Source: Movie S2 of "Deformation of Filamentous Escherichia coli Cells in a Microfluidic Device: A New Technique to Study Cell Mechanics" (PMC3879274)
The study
The author grows E. coli into filaments by inducing SulA, which blocks cell division. Cells sit in narrow dead-end growth channels (about 25 µm long, 1.2–1.6 µm wide) that open into a wide main channel. Liquid pumped along the main channel exerts a hydrodynamic force on the part of a cell that sticks out, and cell shape is followed over time at 30°C.

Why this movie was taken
It is a check on the flow field, one of two similar movies with cells present. Fluorescent beads (red) were infused while cells (green; the strain constitutively expresses YFP) populated the device. During each red exposure a moving bead leaves a trace of its trajectory. The row of parallel grey channels at the bottom is the growth channels; the main channel is above. Scale bar 20 µm. Seven frames; bead size, exposure, frame interval and infusion rate are missing from the available caption. Whether the medium allowed growth is not stated for this movie.

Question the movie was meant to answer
What paths do beads take through the main channel when a cell is present?

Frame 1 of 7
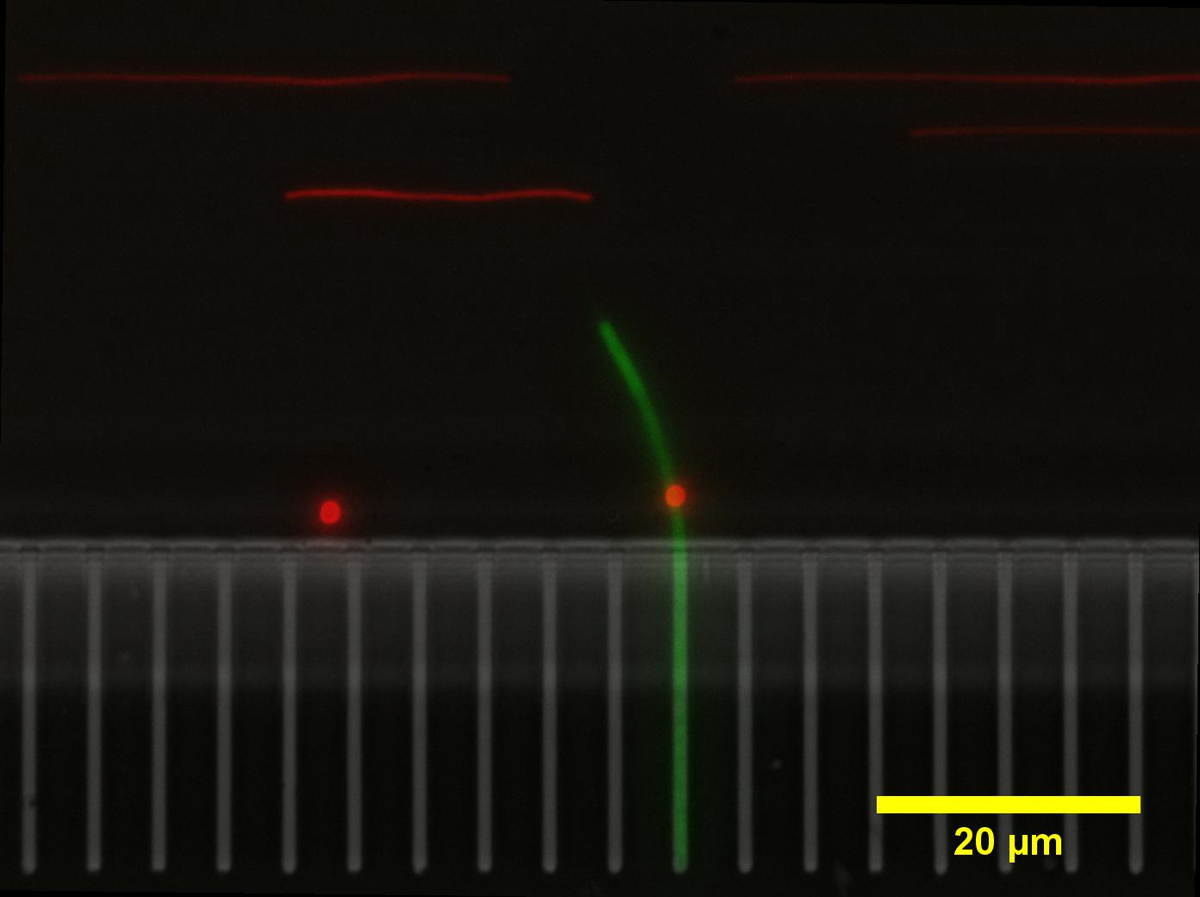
The system is a filamentous *E. coli* cell acting as a cantilever: the growth channel holds one part straight while flow loads the part that protrudes. SulA blocks FtsZ assembly, so a cell can keep elongating without dividing. Its peptidoglycan wall, tensed by turgor, is what resists bending. Here cytoplasmic YFP runs without a visible gap from the closed end of the channel to the free pole, consistent with a single filament about 42 µm long, over ten times a typical cell; the neighbouring channels show no YFP-bearing cells.

About 17 µm of the cell extends into the main channel, and its pole is displaced roughly 5–6 µm sideways. This suggests flow in that direction, although a bead trace alone does not reveal which way the bead travelled. One frame also cannot separate elastic bending from curvature built into the wall by earlier growth.

The beads test the fluid that delivers this load. Those beyond the pole leave long, nearly straight traces parallel to the channel wall, the nearest complete one shorter than one farther out, as expected if flow slows toward the wall, though bead depth also matters. Two beads stayed essentially still during the exposure: one near the wall, and one overlying the cell near the channel mouth, probably stuck.

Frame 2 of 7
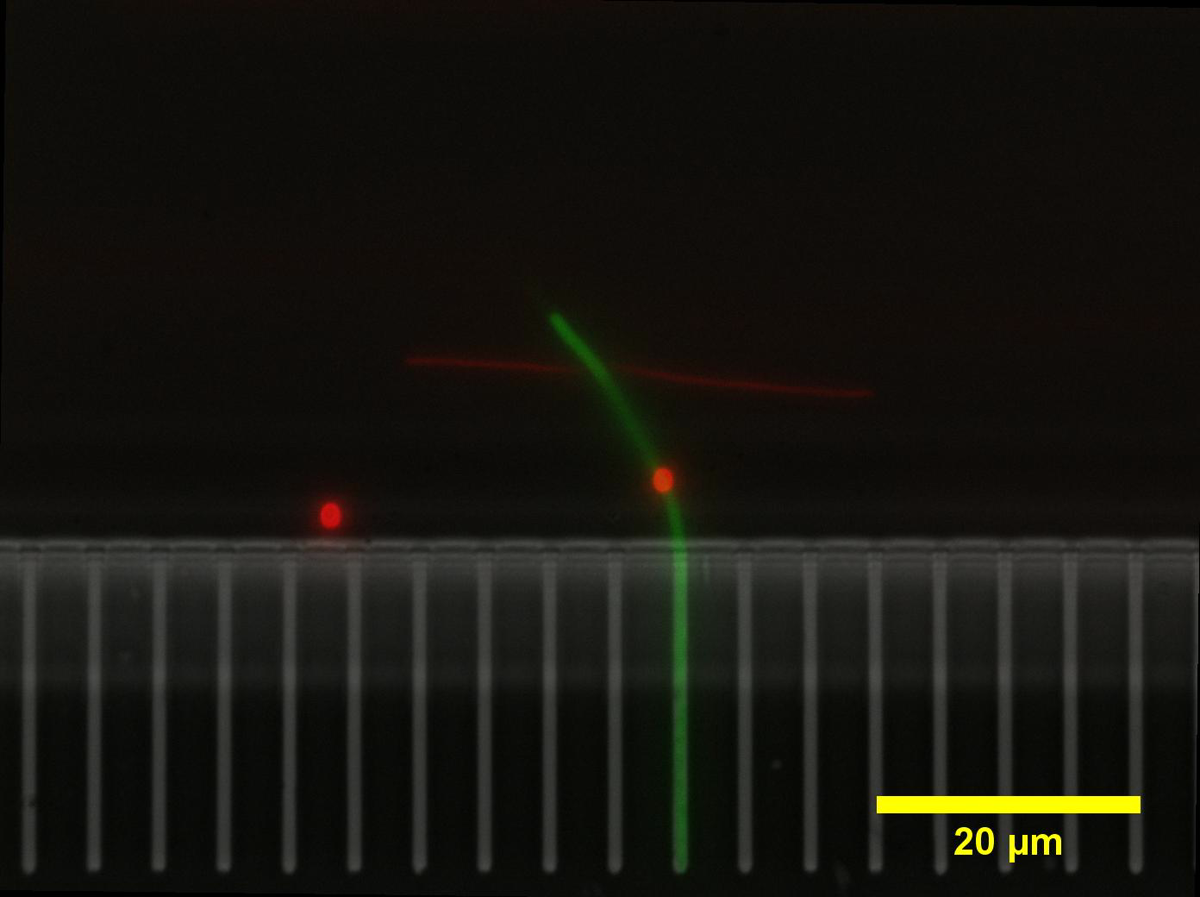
The filament is probably growing: its free part lengthens by about 2.4 µm, to roughly 20 µm, while its other end stays at the closed end of the channel, so it has not simply slid out. The bead on the cell is carried outward about 1.3 µm, and the cell lengthens by roughly 5% on the channel side of it and 7% on the free side. This supports the bead being stuck, and fits earlier work in which *E. coli* expands evenly along its cylindrical wall while the poles stay inert (PMC8042023).

The pole's sideways displacement rises from about 6 to 10 µm. Because deflection climbs steeply with cantilever length, extra protrusion could explain most of this without softer walls; stronger flow or growth-fixed curvature remain possible.

A new bead trace, about 36 µm long, crosses the cell's projected path, so that bead probably passed over or under the filament. The trace tilts away from the channel wall toward the pole's side, by about 2.5 µm along its length and several times the wobble of the earlier traces far from the cell, perhaps showing local deflection of flow around the cell.

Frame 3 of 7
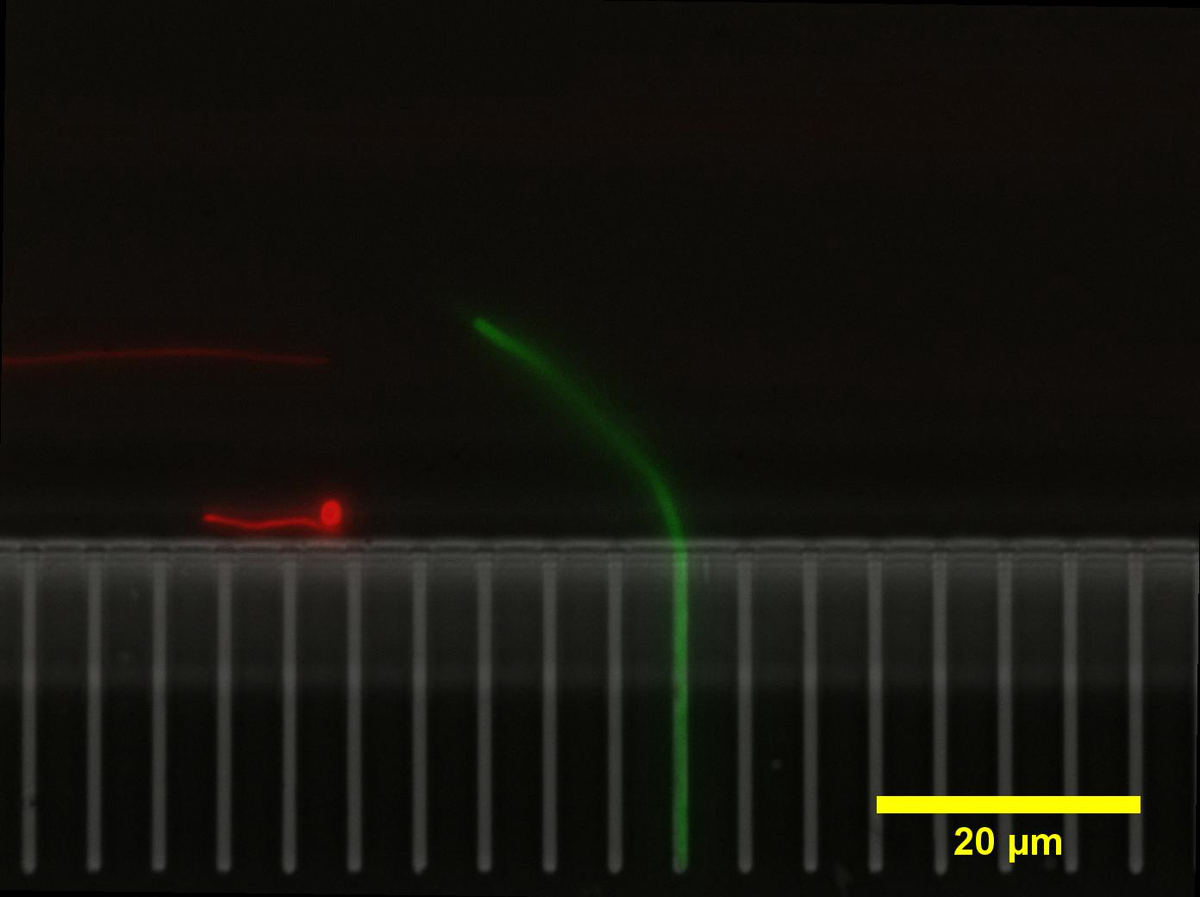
The filament keeps elongating, and its bend deepens as more of it is exposed to flow. Its free part grows by about 3 µm, to roughly 23–24 µm, while YFP still reaches the closed end of the channel. The pole's sideways displacement jumps from 9–10 to about 15 µm, but its distance from the wall hardly changes, so added length is now mostly carried along the flow direction. Curvature is strongest near the mouth, where a clamped, loaded rod has its greatest bending moment. The gain roughly fits deflection rising steeply with length, though growth-fixed curvature is still not excluded. The dimmer, blurred midsection suggests some out-of-focus bowing.

The bead on the cell is gone, so its attachment was temporary, and its drag is not needed to maintain the bend.

Past the pole, a trace at least 25 µm long bows only slightly. Near the wall, a 9 µm trace meets the stationary bead: perhaps this bead broke free mid-exposure, or a second one passed slowly.

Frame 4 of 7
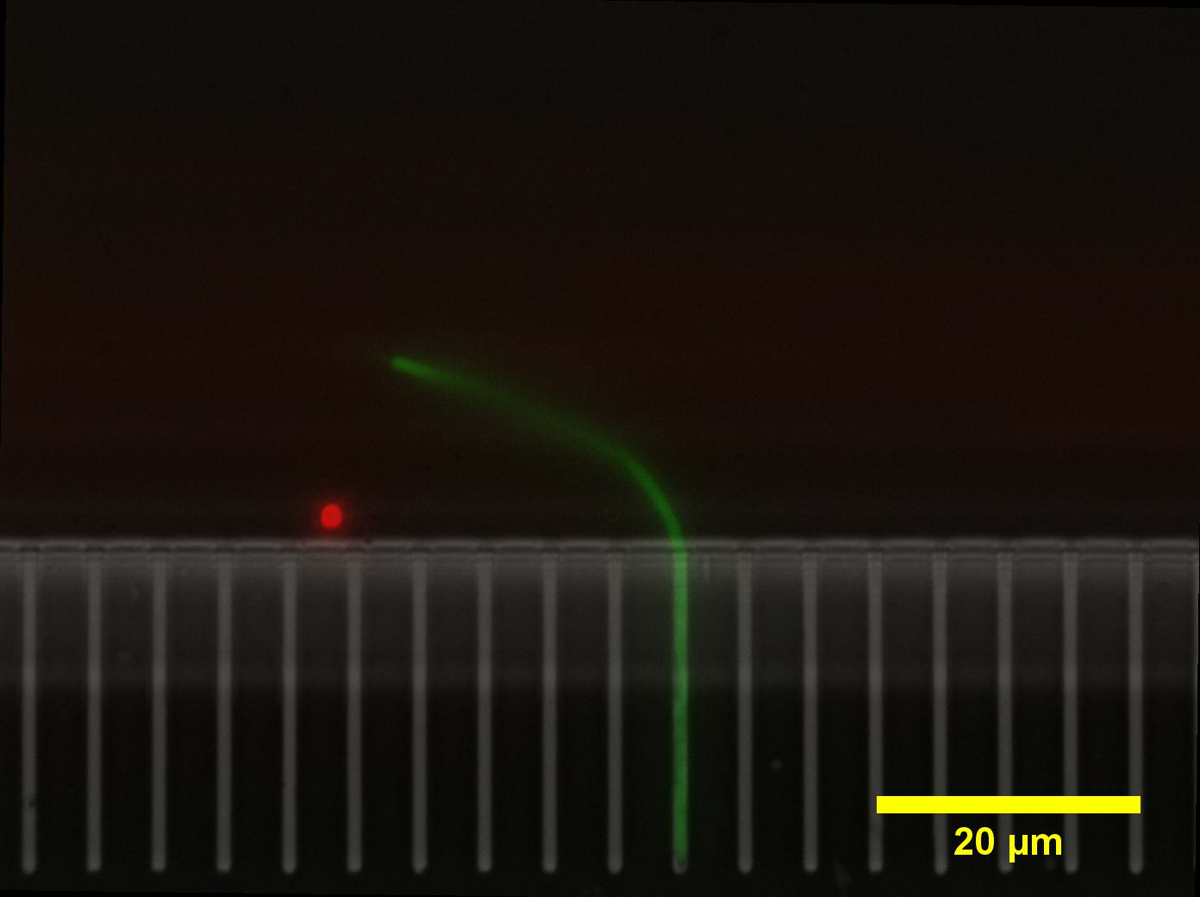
The filament is swinging into line with the flow as it lengthens. Its free part reaches about 27 µm, and the pole moves from about 16 to 22 µm sideways while dropping about 3 µm toward the wall, the first clear decrease in its height. The outer part now lies only about 15–18° from the flow axis, down from 35°, while the strongest bend remains near the mouth. Alignment exposes less of the cell broadside to the flow, so further length should add less bending load than before.

The inner pole appears to have withdrawn about 1 µm from the closed end. Some of the new protrusion is therefore probably sliding, perhaps from axial drag, but most still requires elongation: the whole cell gains roughly 2.5 µm, about 5%.

The near-wall bead remains in place, so the earlier 9 µm trace more likely came from a second, slow bead than from this one breaking free. Bead signal now spreads as a broad, diffuse band along the whole visible length of the main channel and over the cell, probably from one or more beads passing far out of focus. The band runs parallel to the wall, but it is too blurred to report a path around the cell.

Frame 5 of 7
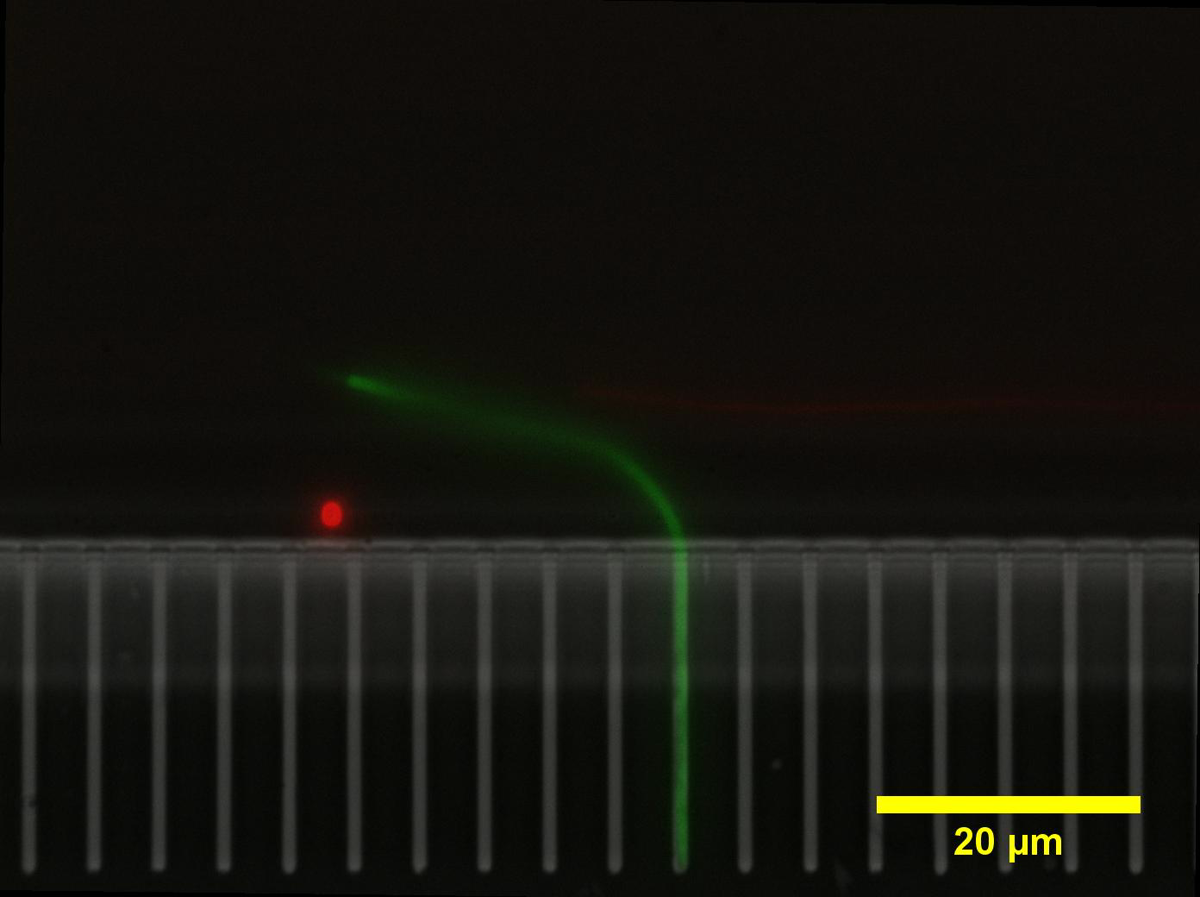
The filament continues to elongate, and nearly all the new length is laid along the flow. Its free part grows from about 27 to nearly 30 µm. The pole moves another 3.5 µm in the bending direction, less than the previous gain of nearly 7 µm, and sinks about 1.5 µm toward the wall. The outer tilt barely changes while the midsection flattens, leaving the bend concentrated near the mouth. This fits the expected loss of broadside load as a cell aligns, although wall curvature fixed during growth could look the same.

YFP again reaches the closed end, so the earlier 1 µm withdrawal was not progressive sliding; elongation explains the new protrusion better.

A faint bead trace, at least 45 µm long, runs parallel to the wall, then veers 1–2 µm away from it above the bend. Together with the similar tilt in frame 2, this suggests fluid is deflected locally around the cell, but the bead's depth is unknown.

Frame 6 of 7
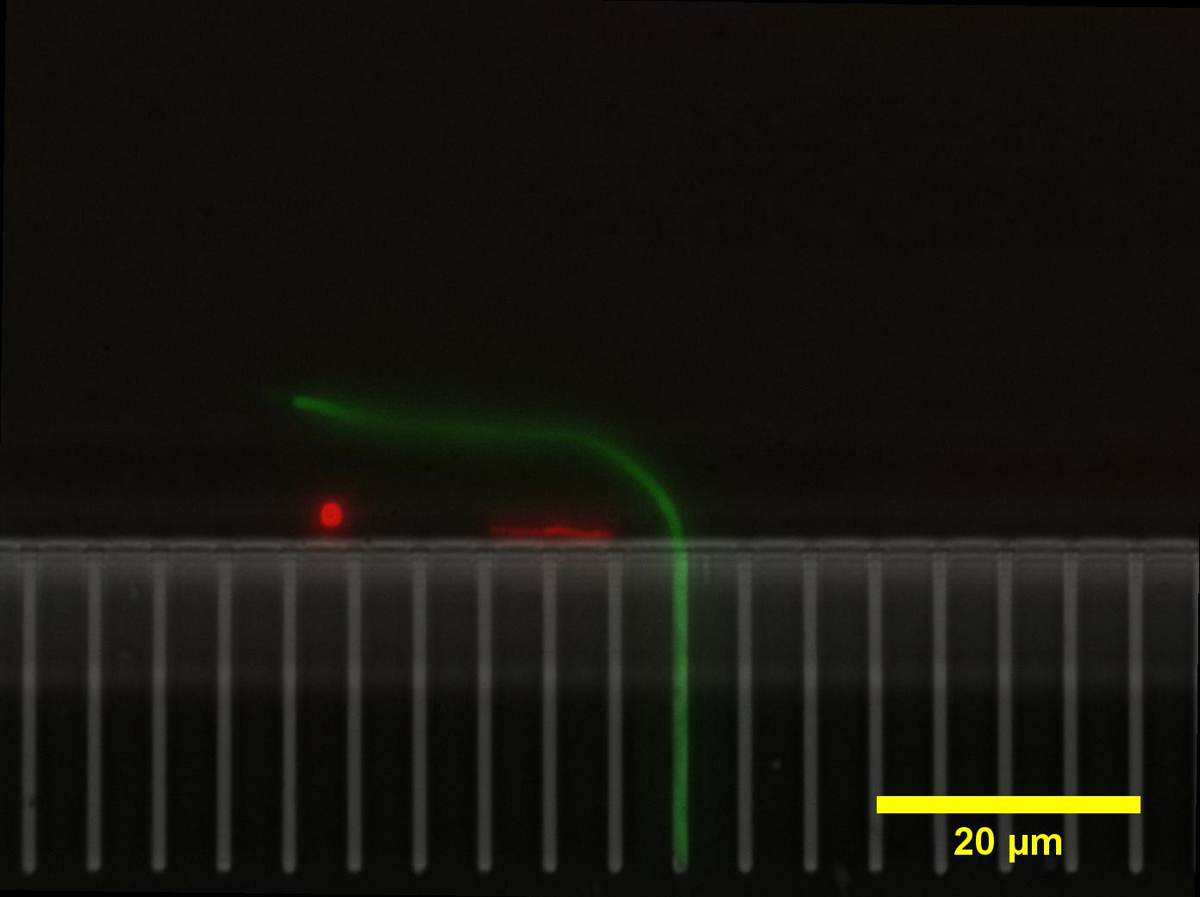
The filament is still elongating, and its outer part is now laid nearly parallel to the wall. Its free part lengthens by almost 4 µm, to about 33 µm, while the inner pole stays near the closed end. The free pole advances about 4 µm along the presumed flow direction and sinks another 1.5 µm.

The midsection has rotated almost level, but the last several micrometres still tilt away from the wall, giving the cell a shallow S-shape. Simple drag along the wall should bend a rod in one sense only, so this reverse curve hints at another influence: uneven growth or curvature retained in the wall, lift near the wall, or a three-dimensional bow, since the midsection remains blurred.

A bead beside the wall, under the bend, leaves a slightly wavy trace only about 9 µm long. This supports slow fluid there and resembles the short trace in frame 3, but wall proximity and sheltering by the cell cannot be separated.

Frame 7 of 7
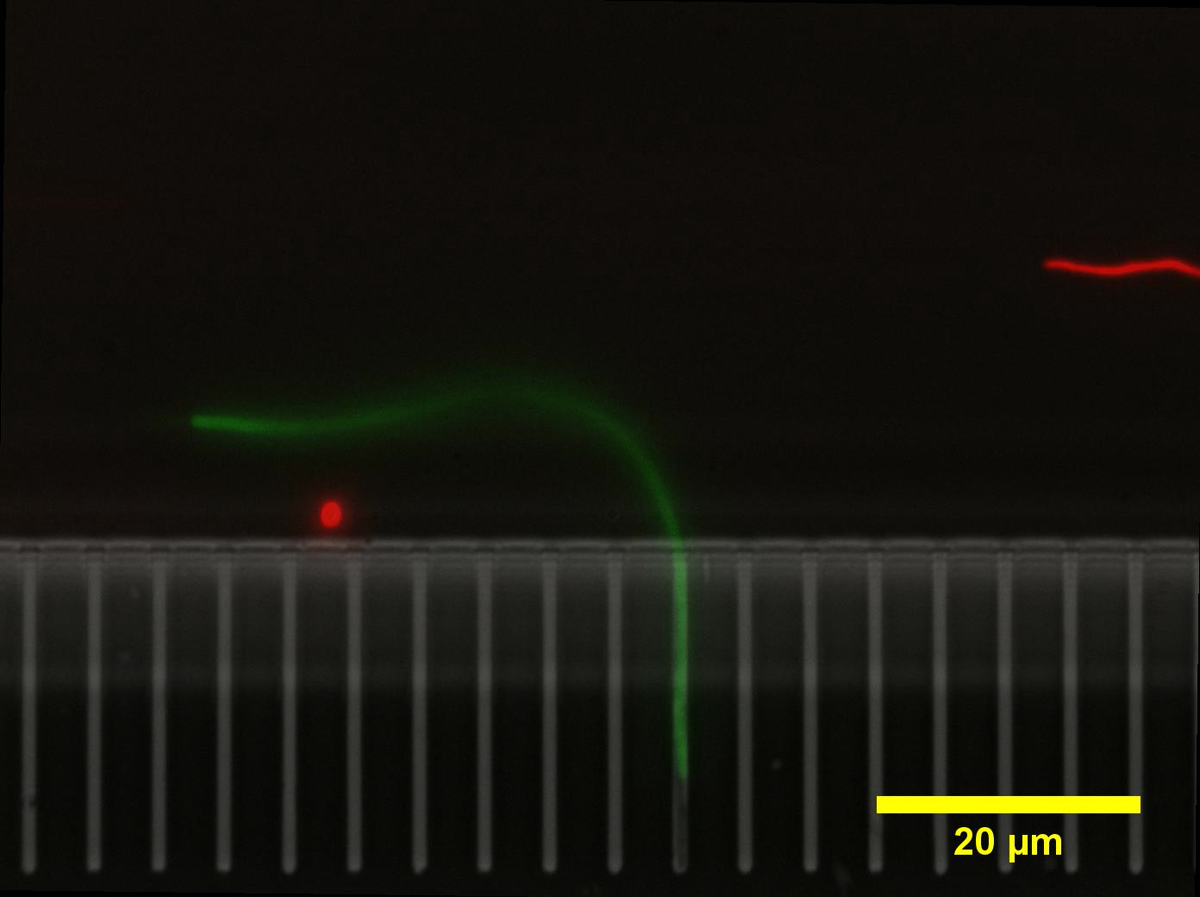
The filament has begun to lose its anchorage: its inner pole withdraws about 6 µm from the closed end, so sliding now outpaces growth. The free part gains roughly 9 µm, reaching about 43 µm, while the whole cell lengthens by only about 3 µm, 5–6% as before. Drag along the aligned outer part probably pulled the cell out as its hold in the channel weakened. The free pole advances nearly 8 µm.

The cell still curves as it leaves the mouth, but only about half to two-thirds as sharply as before, and its strongest bend now lies roughly 9–15 µm farther out, as if partly carried along with the wall. The reverse curve keeps its distance from the free pole. Both favour some curvature retained during growth, as known for *E. coli* grown while physically bent (PMC10350831), since purely elastic bending should peak near the mouth. However, the blurred midsection may be bowed out of plane.

The bright, wavy bead trace lies upstream, well clear of the cell, and is cut off by the field edge, so it tests neither deflection around the cell nor speed.

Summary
A SulA-blocked *E. coli* filament keeps elongating without dividing. Its turgid, growing cell body acts as a flexible rod, held in the growth channel and loaded by flow where it protrudes. The frame interval is unknown, so times are frame numbers.

From frame 1 to 7, the cell lengthens from about 43 to 61 µm, a steady 5–7% per frame and roughly half a doubling, with no visible division. This suggests that conditions supported growth. Through frame 6 the inner pole stays at or near the closed end, so elongation supplies most of the new protrusion, from about 18 to 33 µm. The bend deepens most between frames 2 and 4, when the pole's sideways displacement rises from 10 to 22 µm. The outer part then aligns with the presumed flow, which should reduce its broadside load. A shallow reverse curve is clear by frame 6. By frame 7 the inner pole has withdrawn about 6 µm, and about 43 µm protrudes. Elastic bending and growth-fixed curvature cannot be separated because the load is never removed.

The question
The movie answers this partly. Beads beyond the pole mostly follow nearly straight paths parallel to the channel wall (frames 1 and 3), so any disturbance from the cell is probably local. In frame 2, one trace crosses the cell's projected path, suggesting passage over or under it. Traces near the cell shift away from the wall, by about 2.5 µm along the trace in frame 2 and 1–1.3 µm in frame 5, consistent with local deflection. Far from the cell, traces wobble by only about 0.5 µm, and the two complete traces in frame 1 wobble in step, as shared vibration would produce. Far traces in the companion movie wander up to 0.8 µm, however, so the frame 5 shift is the weaker evidence. Short traces near the wall in frames 3 and 6 fit slow flow there. Frame 4 shows only a diffuse band, probably from out-of-focus beads. Bead depth and direction, few traces and no matched cell-free control limit the answer.

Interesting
1. Retained curvature. As the cell slides out (frames 6–7), its strongest bend moves beyond the mouth and its reverse curve keeps its distance from the pole. Growth under load may have shaped the wall; *E. coli* is known to grow plastically into bent shapes, even with wall insertion arrested (PMC10350831). Confidence is moderate to low, because the blurred midsection may bow out of plane. Stopping flow abruptly and imaging in three dimensions, with growth allowed or halted beforehand, would test this; blocking wall synthesis alone might not.

2. Loss of anchorage. Withdrawal jumps to about 6 µm between frames 6 and 7. Another filament, in the companion movie of flow around cells, also withdraws by up to about 10 µm over its last six frames, once strongly bent, so this is not unique to one cell. Axial drag may have exceeded friction or adhesion in the channel. The slip is clear, but its cause is uncertain. Varying flow, channel width and surface coating while tracking the inner pole would help.

3. A bead as a surface marker. The attached bead moves outward about 1.3 µm by frame 2, with similar fractional lengthening on both sides (5% and 7%). This could mean confined and bent regions grow similarly, as expected if *E. coli* expands evenly along its cylinder (PMC8042023). Confidence is low, from one bead that may have rolled. Several bound beads or labelled wall-anchored markers would test it.

